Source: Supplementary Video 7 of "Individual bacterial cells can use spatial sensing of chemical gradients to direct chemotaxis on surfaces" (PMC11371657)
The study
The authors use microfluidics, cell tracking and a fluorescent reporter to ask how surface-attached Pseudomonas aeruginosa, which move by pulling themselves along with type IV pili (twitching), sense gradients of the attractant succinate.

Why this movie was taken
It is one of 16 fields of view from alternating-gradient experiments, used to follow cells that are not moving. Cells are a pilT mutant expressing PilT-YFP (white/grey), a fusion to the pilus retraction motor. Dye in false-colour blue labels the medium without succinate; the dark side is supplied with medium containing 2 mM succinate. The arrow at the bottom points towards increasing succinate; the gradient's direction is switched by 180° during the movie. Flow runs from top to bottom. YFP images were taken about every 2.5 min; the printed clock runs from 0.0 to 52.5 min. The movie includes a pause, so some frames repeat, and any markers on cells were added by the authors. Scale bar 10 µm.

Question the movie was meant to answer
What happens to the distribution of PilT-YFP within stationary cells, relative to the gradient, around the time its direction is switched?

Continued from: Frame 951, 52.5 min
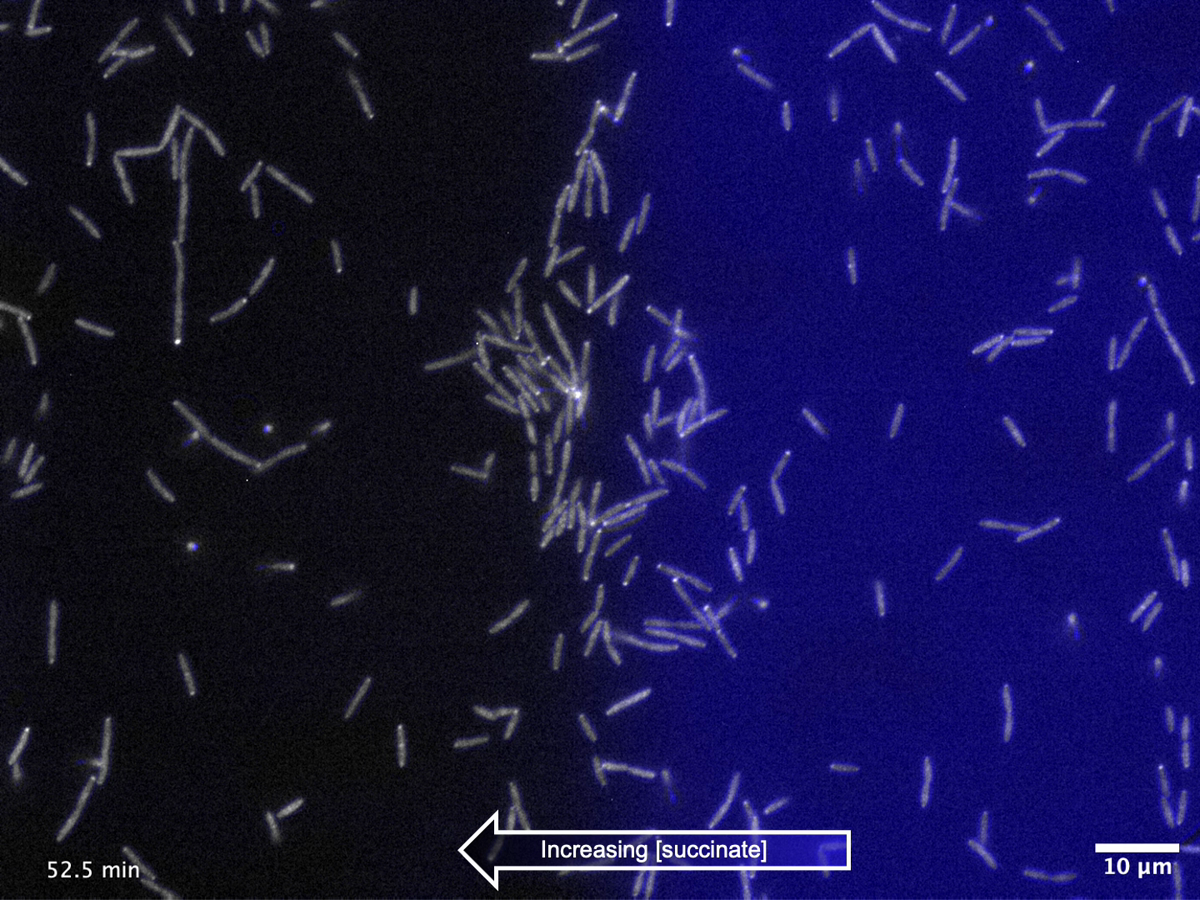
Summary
Surface-attached Pseudomonas aeruginosa twitch by extending and retracting pili at their poles, and PilT-YFP shows where the retraction motor gathers. Before the switch, separable rods within 25 µm of the interface were usually brighter at the pole facing higher succinate (47 of 53 clearly unequal scorings from 0 to 20 min, the same rods often recounted), while distant rods were evenly split (53 and 52). The dye was gone at 25.0 min and reversed by 27.5 min, exchanging the up- and down-gradient poles of cells that had not moved. The old bias disappeared at 27.5 min, and from 30.0 min brighter poles near the interface mostly faced the new up-gradient side (49 of 67 scorings to 52.5 min). Individual tagged cells show why: motor faded at one pole and grew at the other. Two tagged cells then moved upstream with the new up-gradient pole leading. Meanwhile cells grew, divided, and formed and broke pole-to-pole contacts.

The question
Yes, this movie shows PilT-YFP shifting within cells toward the new up-gradient pole after the switch. The tags at 22.5 min mark starting states, and all seven are scored "correct". I could confirm the shift clearly in cells 3 and 4, which repolarised by 32.5 min. Cell 6 reached equal poles by 35.0 min and then favoured the new one for a time. Cell 2 shifted only slightly, and crowding hides cells 1, 5 and 7. The response takes roughly 5 to 15 min and is partial, since some cells keep motor at both poles. Because the poles exchanged before the cells moved, sensing a difference along the body is a natural explanation. The switch also changed concentration over time, however, with a passing rise on one side and a fall on the other. Uniform rises and falls without a gradient, and fields with an unswitched gradient, would separate these. The 5.0 min view repeats the 2.5 min exposure, so it adds no evidence.

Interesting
First, cells 3 and 6 moved upstream after their new up-gradient pole gained motor; cell 6 advanced about 4 µm in 7.5 min. Flow cannot do this, so PilT-YFP probably powers retraction. I am fairly confident of the movement, less of the cause; labelled pili, or the same mutant with an inactive fusion, would test it.

Second, a long rod on the initially succinate-free side grew from about 15.5 µm to 20 µm by 27.5 min and 26 µm by 52.5 min, and a late step suggests it is a chain. Growth without succinate suggests other nutrients, and succinate may have sped it up slightly. Confidence is low, since this is one example; many cells in uniform media would test it.

Third, PilT-YFP spots sat at mid-cell in some rods, and one kinked rod with such a spot seemed to separate by 12.5 min. Motor may mark future poles before division. I am moderately sure; a division-protein marker and membrane dye would show the order.

